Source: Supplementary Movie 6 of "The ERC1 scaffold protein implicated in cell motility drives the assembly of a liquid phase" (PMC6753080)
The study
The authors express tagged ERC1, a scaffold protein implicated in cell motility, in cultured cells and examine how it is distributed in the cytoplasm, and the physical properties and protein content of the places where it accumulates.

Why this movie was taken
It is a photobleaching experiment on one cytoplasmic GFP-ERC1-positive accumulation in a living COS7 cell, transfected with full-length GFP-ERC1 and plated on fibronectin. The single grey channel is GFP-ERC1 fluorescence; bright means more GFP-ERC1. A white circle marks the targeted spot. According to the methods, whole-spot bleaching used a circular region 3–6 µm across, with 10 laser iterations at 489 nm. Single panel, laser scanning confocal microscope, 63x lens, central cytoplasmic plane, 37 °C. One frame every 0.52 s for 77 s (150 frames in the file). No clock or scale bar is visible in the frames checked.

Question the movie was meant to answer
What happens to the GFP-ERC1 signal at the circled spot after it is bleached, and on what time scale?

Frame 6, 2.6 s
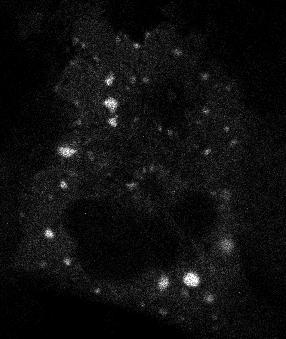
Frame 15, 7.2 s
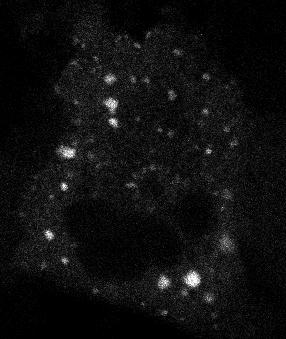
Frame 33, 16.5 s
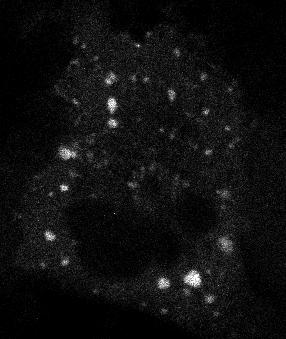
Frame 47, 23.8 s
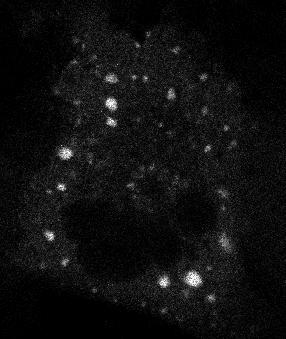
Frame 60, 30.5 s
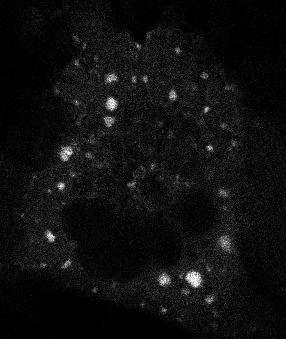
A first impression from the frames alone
The dilute GFP-ERC1 pool refills slowly, suggesting it is not a freely diffusing monomer. Seen: a dark halo wider than the assembly remains at 4-7 s. My notes put the surrounding pool at about a third of its starting level after bleaching, nearly 80% by 16.5 s, and a plateau near 84-85%. Known: a soluble protein of ordinary size usually refills a bleached zone a few micrometres wide within about a second or two. Inference: dilute ERC1 may be oligomeric, carried in small sub-resolution clusters, or transiently bound to cortex or microtubules. If so, part of the assembly's half-time of about 8 s reflects supply and not turnover inside it. The size of the bleached halo has not been calibrated, so a very broad bleach is the main alternative.

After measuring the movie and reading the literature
Bleached cytoplasm around ERC1 droplet refills over seconds
In the one cell that could be measured, bleaching an ERC1 droplet also bleached the diffuse ERC1 around it, which took about six seconds to half-recover; a bleach lasting seconds plus a large, elongated protein dimer could explain this, but no control was filmed to prove the cause.

No GFP control, equal-mass control or assembly-free bleach was filmed, so the cause of the slow refill is untested. What follows rests on one bleach in one cell.

The bleach removed more than the droplet. In the first post-bleach frame the diffuse GFP-ERC1 around it is down to about 0.3 near the centre, and the loss fades out well beyond the drawn circle. With puncta masked and fading corrected, the neighbouring ring refills with a half-time of 6.0 s to about 93%. The first reader's observation stands, except that the 84-85% plateau is probably imaging fade.

The expected one- to two-second refill does not match the experiment performed. Fig. 1f shows this cell, and its scale bar makes the circle about 7 µm across. Methods describe ten bleach iterations every 0.52 s. The movie joins the frames around the bleach as if consecutive, yet puncta elsewhere change more there than between any other pair, indicating roughly 2.5-7 s of hidden time. Molecules could move through the spot while it was bleached and widen the hole.

A diffusion model with this bleach gives an effective D of about 2.5-3 µm²/s; a free starting profile gives 1.9-3.2, and an added non-diffusive refill about 1.5-2.1. Values of 14-25 or 0.5 fit much worse. The model is imperfect: sectors range from 2.1 to 5.3, a residual misfit remains, and simple Gaussian broadening was not conserved.

The paper already reports soluble ERC1 as a 119 nm dimer, and cytosolic brightness as dimer-like. Such a rod should diffuse at about 22-24 µm²/s in water, perhaps 5-8 in cytoplasm by an assumed slowing. The remaining few-fold gap may be weak binding, puncta, geometry or model error. The brightness data argue against large clusters as the main form; my own cluster test is too weak to add much.

Supply limitation is plausible because the droplet (9.2 s) trails its surroundings (6.0 s), but the model without supply fitted slightly better (0.063 against 0.069). This cell is also slower than the published 6-cell mean of 5.6 s, so nothing can be said about that average. Movie 2 shows no spreading halo. The principle that surroundings shape droplet FRAP is known.

Verdict: real observation in one cell, partly right interpretation, an unquantified case of a known FRAP effect.

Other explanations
1. Transient binding, or exchange with small puncta, slows a dimer (about 35%; can coexist with the best explanation). For: D is below the rod estimate; the extra refill term improves fits slightly; about 20% of in-plane fluorescence is in visible puncta. Against: that fraction alone would slow diffusion only about 1.25-fold (inference).

2. Dilute ERC1 is mainly in sub-resolution clusters or higher oligomers (about 8%). Against: Number and Brightness median is dimer-like, in the paper's 25 cells, although some cells reach about 5 times monomer. Frame-to-frame correlation in dilute cytoplasm equals the nucleus (-0.065 and -0.068). This test is weak: injected slow spots of peak 20 gave -0.045, but peak 4 only -0.060.

3. Broad optical bleach sets the halo width (about 20% as main cause). For: the exact bleach profile is unknown. Against: movie 2 has a sharp edge, though in another cell type, plane and time base. It would not explain slow refill: with a free initial profile D is still 1.9-3.2.

4. Drift, focus, offset, saturation or splice as cause (under 3%). The loss is local and control cytoplasm is stable. There is a hidden time gap, but it affects width, not the existence of the halo. GFP dark-state return and refill from other planes are untested.

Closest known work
Nearest: PMC6753080 (source, opened): droplet FRAP of this cell and dimeric cytosolic ERC1. Left as new: the refill curve and an approximate effective D for the dilute pool, in 1 cell.

PMC8580480 (opened, passages): recovery at a droplet boundary depends on dilute-phase diffusion, bleach geometry outside and neighbours. Same principle; not ERC1.
PMC13645380 (opened, passages): separates dilute-diffusion-limited exchange from other limits; theory plus DNA droplets.
PMC5773524 (opened, passages): GFP-ERC1 near invadosomes recovers with t1/2 40 s, read as exchange with cytoplasm; no dilute-pool analysis in the passages read.
PMC9758202 (opened, passages): full-structure FRAP mixes phase viscosities and interface exchange.
PMC3158749 (opened, passages): cytoplasmic FRAP estimates depend on normalisation and cell structure.
PMC6451077 (not opened; abstract): FRAP model including diffusion during bleach frames.
PMC9825591 (not opened; abstract): complexes in the dilute phase of Rubisco and EPYC1.

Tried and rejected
- Movies 7-9 as controls: the bleach lies in the dense phase. ERC1 lacking residues 1-147 spreads far more (sigma 10 to 20 px) than full length (8.9 to 9.4), which concerns the condensate.
- Movie 2 as a halo replicate: sharp edge, no spreading; dilute pool and plaque cannot be separated. Counts against a general halo.
- Gaussian broadening as a diffusion test: failed, amplitude times sigma squared fell from 389 to 109. The fit window and normalisation ring explain part, so a simulation with a normalisation ring was used.
- Supply test: rms 0.069 with supply, 0.063 without; not discriminating and slightly favouring no supply.
- Correlation test for slow clusters: negative but weak for dim clusters.
- Instantaneous bleach of the circle: predicts 0.02 at r 9.5 px against 0.29 observed and fits worse (0.118 against 0.097).
- The first fit script failed on an empty bin and was rerun.

